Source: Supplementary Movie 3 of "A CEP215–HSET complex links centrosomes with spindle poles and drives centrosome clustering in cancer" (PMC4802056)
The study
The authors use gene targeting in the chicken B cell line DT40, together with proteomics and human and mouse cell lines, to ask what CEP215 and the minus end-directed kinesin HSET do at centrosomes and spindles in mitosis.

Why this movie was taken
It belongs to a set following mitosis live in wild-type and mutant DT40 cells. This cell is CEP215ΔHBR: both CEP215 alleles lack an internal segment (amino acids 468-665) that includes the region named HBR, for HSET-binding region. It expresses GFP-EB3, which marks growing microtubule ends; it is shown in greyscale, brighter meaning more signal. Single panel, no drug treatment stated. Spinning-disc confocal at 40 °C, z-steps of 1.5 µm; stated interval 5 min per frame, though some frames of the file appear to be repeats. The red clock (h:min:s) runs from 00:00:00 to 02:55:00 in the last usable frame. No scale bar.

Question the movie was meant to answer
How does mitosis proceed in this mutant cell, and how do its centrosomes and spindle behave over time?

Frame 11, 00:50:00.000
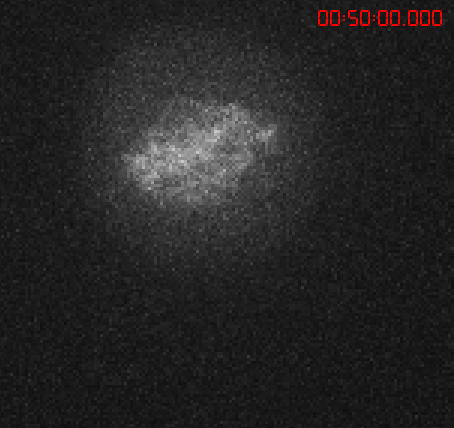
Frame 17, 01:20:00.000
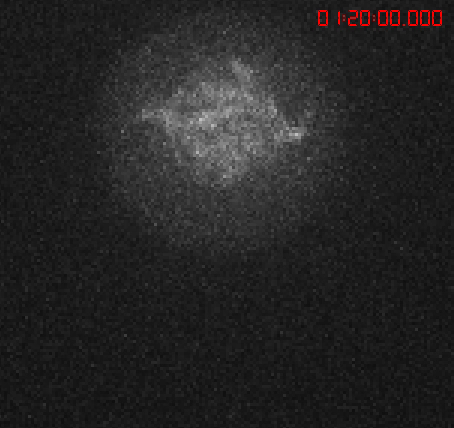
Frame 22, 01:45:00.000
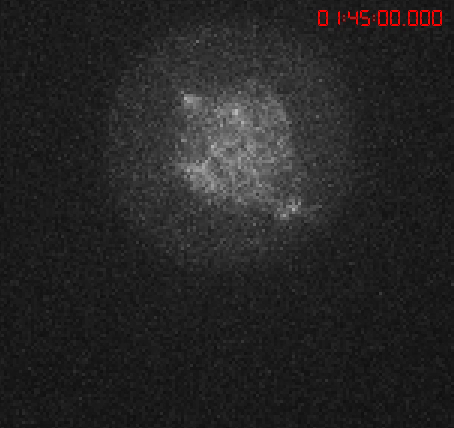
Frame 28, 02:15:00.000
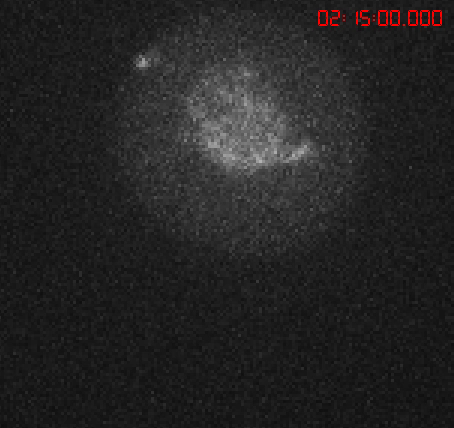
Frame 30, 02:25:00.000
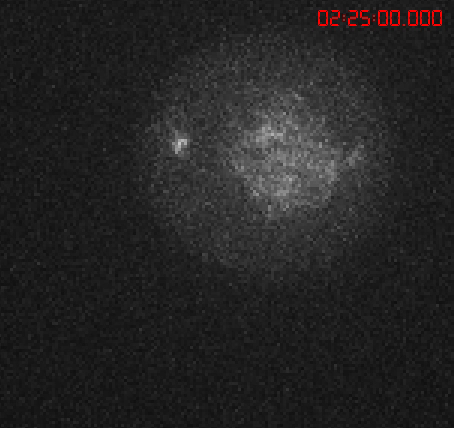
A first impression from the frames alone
Centrosome attachment is reversible and alternates between ends before it fails. Seen: one focus is out on a bridge at 00:40, closer at 00:50, on an arm at 01:00, hard to separate from the body at 01:10, and on a stalk at 01:20. The opposite focus stands out at 01:10 and 01:30, lies at a body corner by 01:45 to 01:55, goes out on a bridge at 02:05, and is at the cortex without a visible bridge at 02:15. By eye, the distance between foci stays near 0.55 to 0.6 of a cell diameter from 00:40 to 02:05, so at several times one gap is wide while the other is narrow. Known from other work: CEP215-HSET binding helps join centrosomes to spindle fibres. Inference: residual crosslinks may break and reform, with the body shuttling between two centrosomes that keep their spacing. Loss would then be a fluctuating process, not one break.

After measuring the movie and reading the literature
Loosened centrosome swings out and back before detachment
In this chicken cell with poorly fastened centrosomes, one of the two moves out on a thin stalk and comes back against the spindle while the other is later lost, but the two ends do not measurably take turns.

Question: do centrosomes in this CEP215dHBR cell leave in one step, or move out and back with the two ends alternating?

What failed first. The ends do not demonstrably alternate. Over nine distinct images the gaps are not significantly anticorrelated (rho -0.42, p=0.26; +0.13 to -0.35), and both are small at frames 15 and 24. Gap sum follows separation (rho 0.88), as expected if pole distance or tilt changes. Three-dimensional gaps, a centriole marker and fast sampling are needed and unavailable.

What is seen. The file's 37 frames are 18 distinct images. One focus lies on a stalk at frame 9 (+0.073 cell diameters [0.044, 0.101]) and is at the body edge by frame 11 and just inside it at 15. The return appears in all settings. The opposite focus looks out at 19, back by 24, out at 26 (three of four settings), but its ranges overlap in a check. It is lost at 28 (+0.218). So the best measured return and the loss belong to opposite ends; return then loss of one centrosome is likely, not shown. Separation stays 0.57 +/- 0.035 to frame 26.

Other movies. Wild-type foci remain embedded in the three frames measured. In dHBR Movie 2 both foci go from stalks to flush together, though separation falls from 0.80 to 0.55 and tilt could contribute. In dHBR Movie 4 no focus clearly returns: its low frame-5 value depends on a thick arm being counted as body. HSET-KO Movie 5 shows stalks lengthening and shortening by eye only. Measured count: 2 of 3 dHBR cells, 3 of 6 foci; alternation in none.

Meaning (inferred). A weakened, flexible microtubule tether, pulled outward and drawn in, would fit; cytochalasin D reducing detachment agrees. The reader's residual CEP215-HSET crosslinks are disfavoured, since dHBR protein binds no detectable HSET, but are not excluded. Visible stalks suggest continued connection; no bond breaking or reforming was observed.

Paper. Fig 3h counts partial and full detachment, and captions name both. I found no description of return. PMC4802056 is nearest; PMC13159102 concerns centrosome clustering. Two older leads could not be opened.

Cautions. Few cells, hand-seeded foci, uncertain identity at frames 15-17, unknown projection. At 5 min per distinct image, the clock overstates time about twofold (inference).

Verdict: reversible displacement of one centrosome is supported; alternation and shuttling are not, and mechanism is untested. Modest interest.

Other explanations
(1) Residual CEP215-HSET crosslinks breaking and reforming (first reader): dHBR protein pulls down no detectable HSET (Fig 3e), and stalks seem to lengthen and shorten in HSET-KO (by eye, one cell), which would mean this bond is not needed; not a measured exclusion. Other linkers (dynein/NuMA, CM1-microtubule binding, spindle HSET) remain possible. About 15%.
(2) Tilt, focus or stalk bending over the body: separation tracks gap sum (rho 0.88). A rigid tilt taking separation 0.55 to 0.51 would shrink a gap only about 7%, but R gap goes 0.073 to about 0, so rigid tilt alone fails there; out-of-plane bending is not excluded. A tilt of about 47 degrees could explain Movie 2. About 25%.
(3) Body shuttling between centrosomes of fixed spacing: f9 and f26 are opposite configurations, but no significant anticorrelation and both gaps are small at f15 and f24. About 5%.
(4) Change of body shape or segmentation mistaken for gap change: extra corners at f17 and f22, thick arm in Movie 4, uncertain focus identity at f15-17. Contributes.

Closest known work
PMC4802056 (opened): nearest. Same movie and cells; reports partial and full detachment and their actin dependence. Left as new: a partly detached centrosome can return to the body edge. PMC13159102 (opened, passages): HSET transports and clusters CDK5RAP2 foci, with clustering and declustering in cancer cells; reversible, but between centrosomes and not centrosome to spindle. Barr 2010 (CM1-deleted DT40) and Goshima 2005 (S2 cells) are memory leads; guessed ids were not available, so prior description there is untested. Ten searches showed no paper on reversible pole attachment in title or opening.

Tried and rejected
Anticorrelation of gaps: not significant at any setting. Movie 4 as a measured return: withdrawn, the low value at frame 5 depends on counting a thick arm as body. HSET-KO stalk changes: by eye only, so no longer used as proof. First sweep gave no output; redone. Clock: 18 distinct images here and 9 in Movie 2 are spread over 37 frames, while WT, Movies 4, 5 and 6 have no repeats. If 5 min per distinct image holds, this record is about 85 min, not 175 (inference), so no rates or dwell times are claimed.

